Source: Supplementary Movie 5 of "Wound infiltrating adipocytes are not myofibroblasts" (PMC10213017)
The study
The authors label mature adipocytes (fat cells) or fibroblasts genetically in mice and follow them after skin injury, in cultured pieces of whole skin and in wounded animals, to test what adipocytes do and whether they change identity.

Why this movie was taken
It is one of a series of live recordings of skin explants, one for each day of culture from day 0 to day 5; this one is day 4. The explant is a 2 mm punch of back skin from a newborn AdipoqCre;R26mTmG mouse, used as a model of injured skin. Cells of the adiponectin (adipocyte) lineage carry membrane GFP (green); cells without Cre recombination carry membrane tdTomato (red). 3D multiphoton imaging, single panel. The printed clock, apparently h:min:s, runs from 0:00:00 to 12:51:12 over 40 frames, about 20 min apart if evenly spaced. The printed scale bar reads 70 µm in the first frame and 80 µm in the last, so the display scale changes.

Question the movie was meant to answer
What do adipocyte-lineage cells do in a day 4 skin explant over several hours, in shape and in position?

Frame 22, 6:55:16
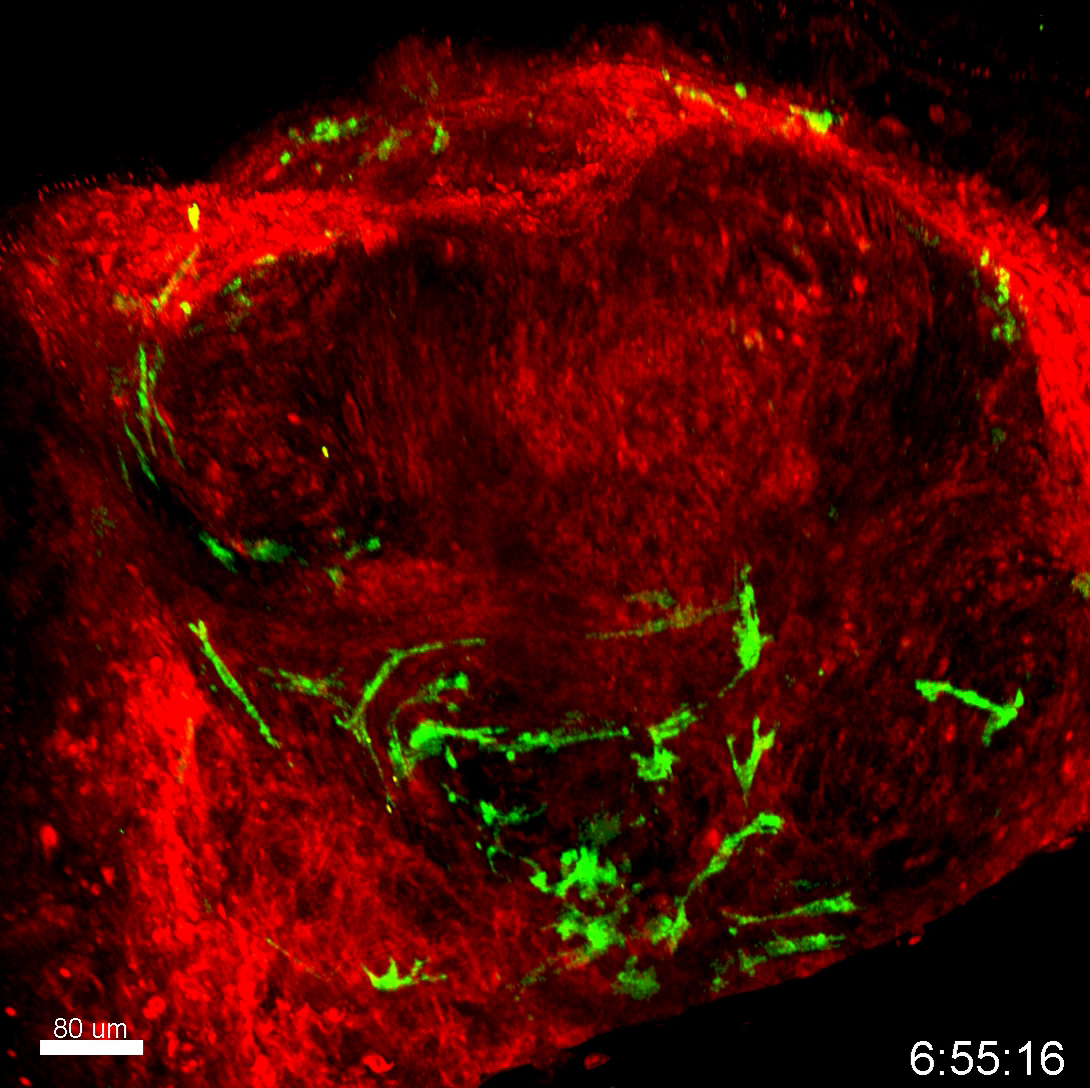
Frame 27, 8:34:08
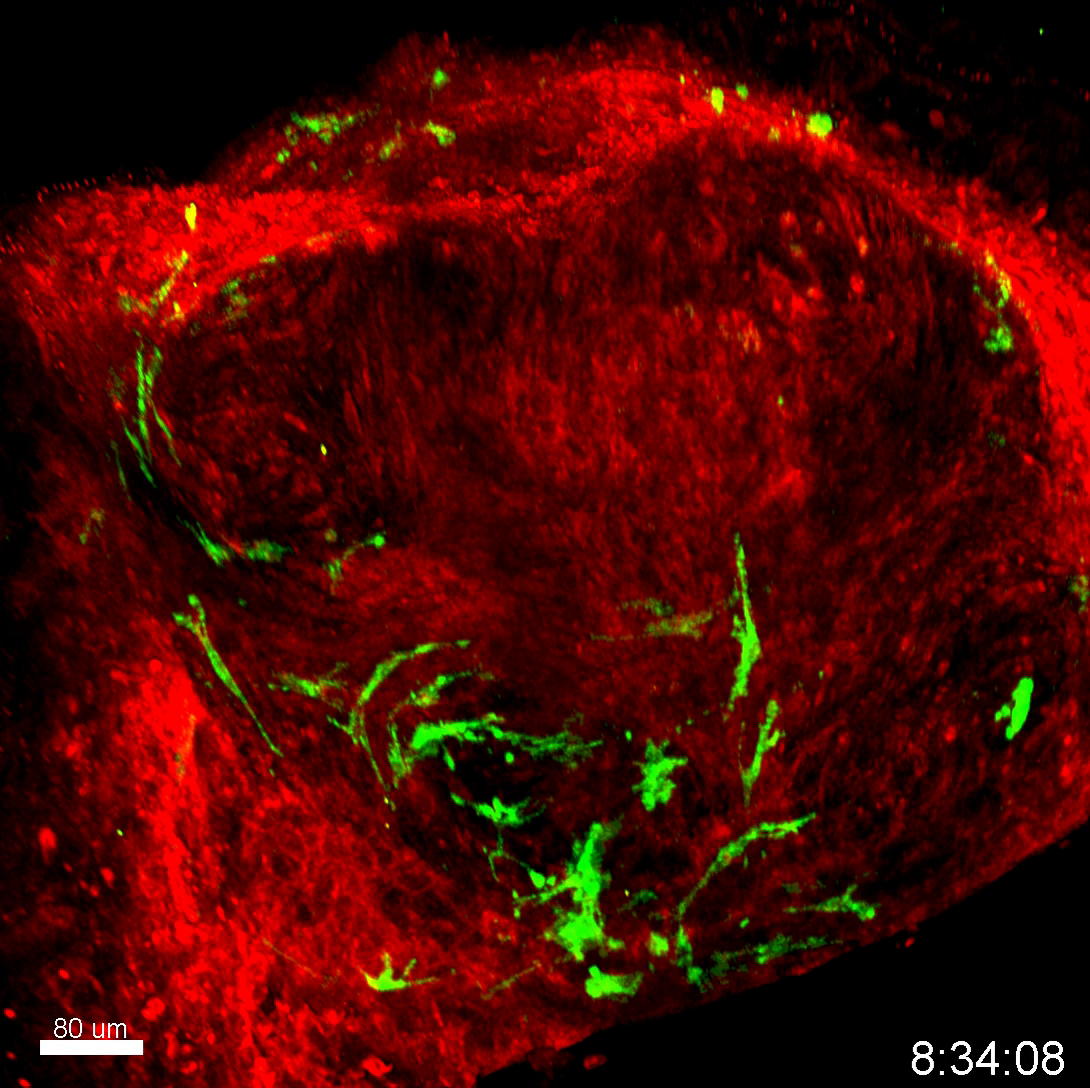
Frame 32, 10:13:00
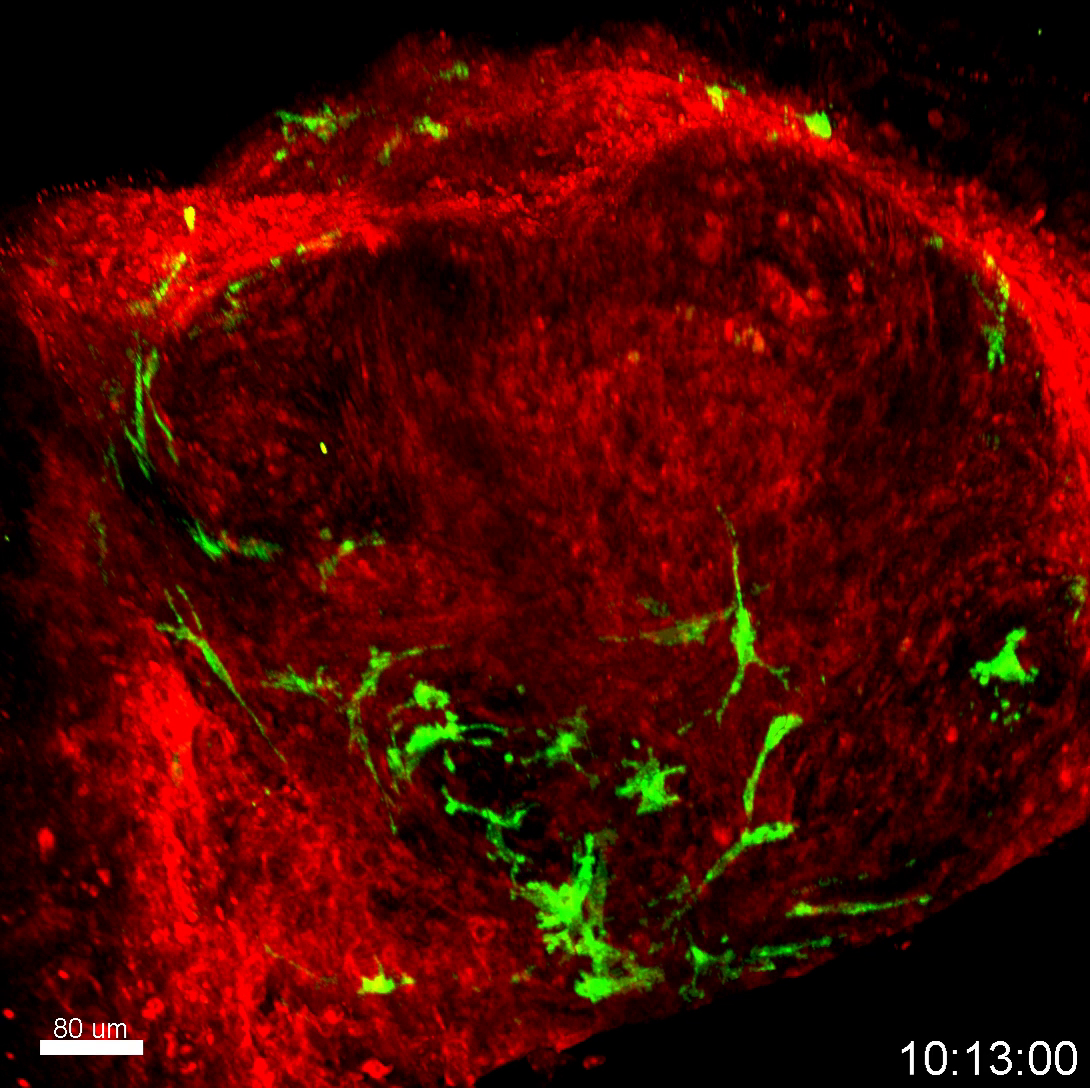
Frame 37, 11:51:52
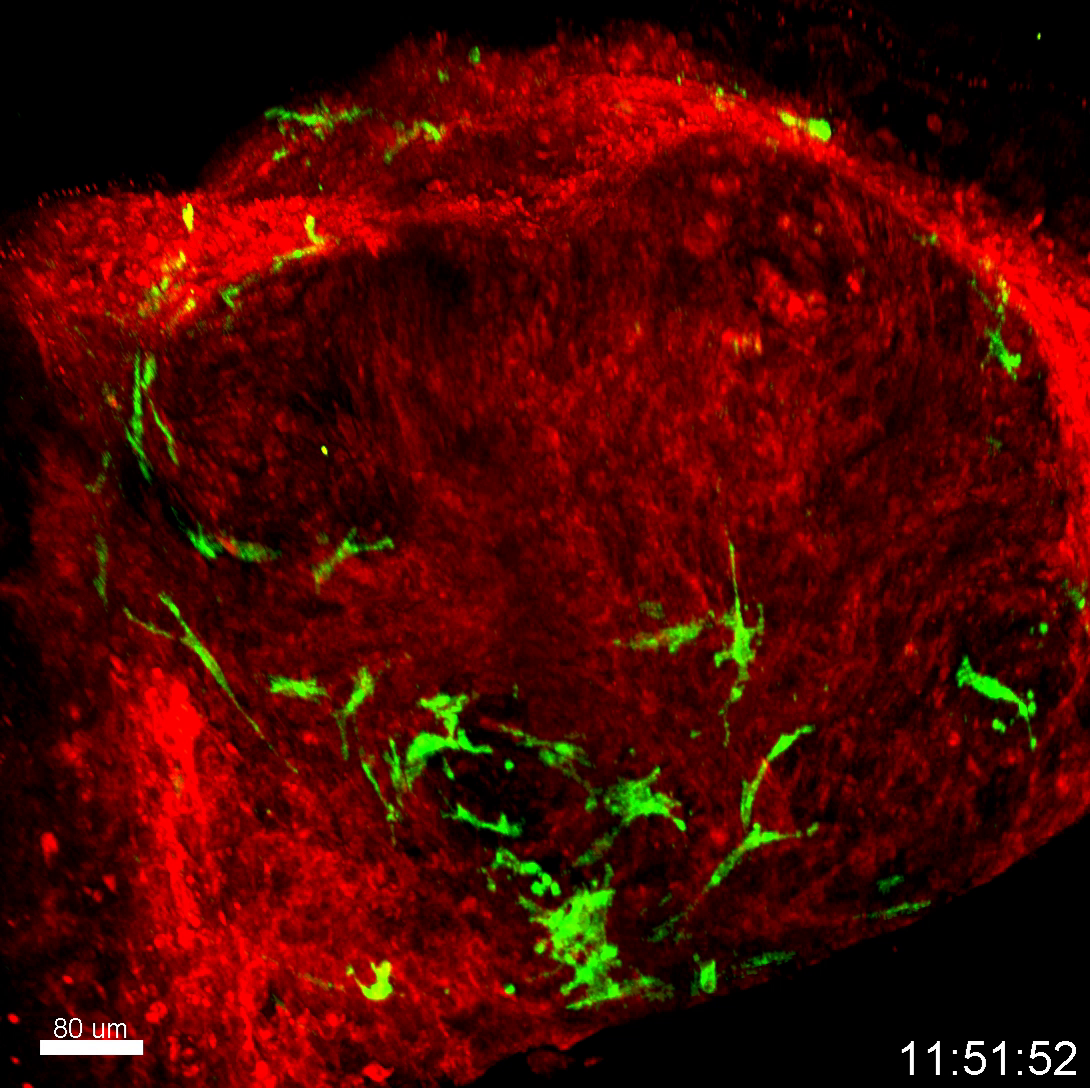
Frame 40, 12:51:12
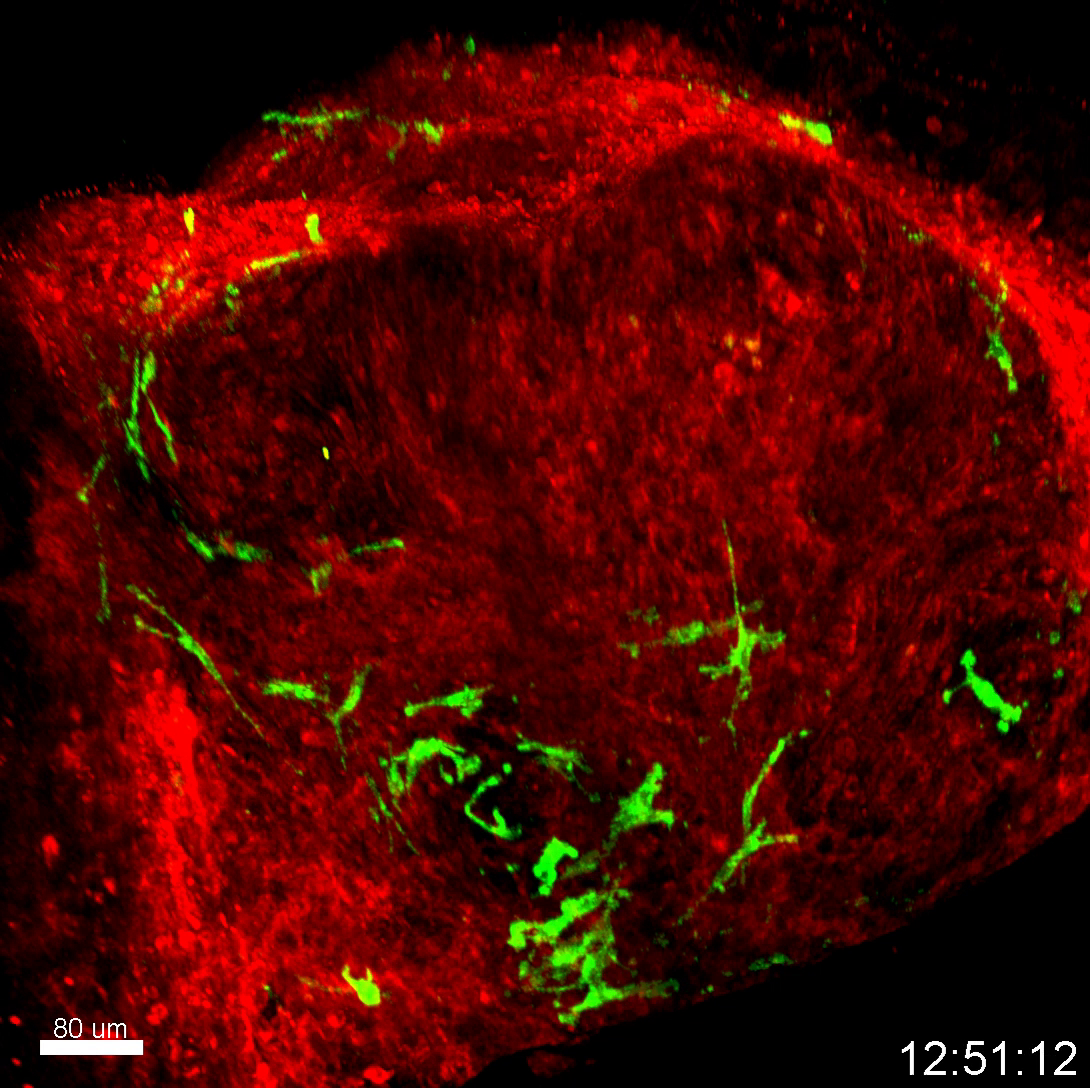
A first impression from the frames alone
A displaced adipocyte-lineage cell leaves GFP-positive bodies behind, and a thinning thread strands its terminal knob. Seen: after taking several lobed forms, the cell shifts its bulk. Rounded GFP pieces stay where it had been, and a thread then beads and leaves a knob behind (about frames 33-35). Known: fibroblasts can leave membrane at retraction fibres, and migrasomes form on such fibres. Inference: post-injury adipocyte-lineage cells may deposit membrane bodies that neighbours could take up. The pieces look larger than typical migrasomes, so torn rear membrane or blebs are as likely. The background does not mention shedding.

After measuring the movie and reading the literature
A moving fat-lineage cell leaves pieces behind
In a cultured piece of injured mouse skin, one restless cell of the fat-cell lineage appears to leave behind membrane-labelled lumps about 7-11 micrometres wide and the tip of a snapped arm, while it goes on changing shape; one cell in the day 3 movie also leaves a small piece, but no test shows that the pieces are sealed off or taken up.

What cannot be tested comes first: this movie is a projection with saturated green at 20 min steps, so whether the pieces are sealed, what they hold and whether neighbours take them up are unknown. The only uptake check, red signal at the pieces, found no enrichment and had no positive control.

What is seen: one cell near the right side of the day 4 explant stretches, balls up and re-extends. From frame 29 its bulk shifts and rounded lumps remain at the rear. Separate pieces rise from 0-1 to as many as 8, and from under 3% to 6-27% of the green area; two nearby cell-free boxes held almost no lumps of that size. Lumps are mostly 7-11 µm. The main rear lump keeps its tissue position within 5 µm for about three hours. In frames 33-35 an arm thins to a thread, beads and breaks, leaving a knob that stays separate to the end.

What speaks against it: two of this cell's four arm retractions left nothing large, one left only dim specks, and one left a lasting knob. An arm tip that looked separate in frame 21 rejoined in frame 22. The knob drifts about 21 µm relative to the tissue near the rear cluster and dims. The cell touches the rear cluster again.

Repeat: one of five other movies. On day 3 a cell moves about 100 µm and leaves a 5-6 µm body and a 16 µm body that may be a second cell. Day 2 is only suggestive; the day 1 group examined left none, and showed one green shape resolving into three cells. Days 0 and 5 cannot test it.

The best explanation is incomplete retraction with fragmentation. Migrasomes proper are unlikely by size and speed. Death is unlikely because the cell keeps its area and motility; light damage is not excluded.

The source text, legends and figures opened do not report it; Fig. 2d shows unremarked loose green specks. Figs 1, 3, 4, 5 and Supplementary Figs 1, 3, 4, 5 were not viewed as images. Searches found no report in adipocyte-lineage cells. The nearest opened paper is the migrasome review; what is left as new is the cell type and the larger size, in two cells. The first reader's observation holds; membrane transfer to neighbours has no support here.

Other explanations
1. Pieces still joined by thin or deeper processes (about 20%, mainly for the rear cluster). For: projection, saturation, false gap in frame 21, re-contact at frames 35 and 39-40; the knob's drift could also mean a hidden link. Against: the knob's thread was seen to break into beads and fall to zero.
2. Classic migrasomes or retractosomes as the main kind (about 5%). For: knob at a thread tip, beads on a string. Against: 0.5-3 µm formed over hours, or 50-250 nm, versus 7-11 µm within one 20 min step. Blur and saturation enlarge the apparent size.
3. Dying or light-damaged cell shedding blebs (about 7%). For: lobed forms, frames 23-31. Against: area kept, new arms to frame 40. Sub-lethal damage is not excluded.
4. A second green cell or debris (about 3%). A dim separate green object exists at upper right, but the pieces start attached to the bright cell.
5. Lipid expulsion: not testable, no lipid stain in the movie.

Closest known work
PMC11473597 (migrasome review; opened, passages) is the nearest known: migrating cells, fibroblasts included, leave membrane bodies at retraction-thread tips, in vivo too. Left as new: the cell type, and size (7-11 µm against 0.5-3 µm).
PMC6113741 (fly fat body cells; opened, passages): fat-type cells migrate to wounds and bleb there; no remnants in the passages read.
PMC10213017 (source; opened, passages): same movies, remnants not mentioned.
PMC13419584 (neutrophil cytoplasts in lung), PMC7806483 (neutrophil trails), PMC12095275 (adipocyte liposecretion): listing abstracts only, not opened; other cells or other material.

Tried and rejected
Counting tiny specks (6-49 px): also seen in cell-free boxes, not used. Third control box held green cells, discarded. Red enrichment as a sign of uptake: none, and no positive control. Treating a single-frame gap as detachment: rejected, since the frame 21 tip rejoined. Claim that all pieces stay in place: withdrawn, the knob drifts about 21 µm. Day 1: negative. Day 5: too dense. Lower-centre cluster of this movie: too crowded. Literature searches for shedding by adipocytes or skin stromal cells: no direct report. The display rescaling at frames 11-13 precedes the event.

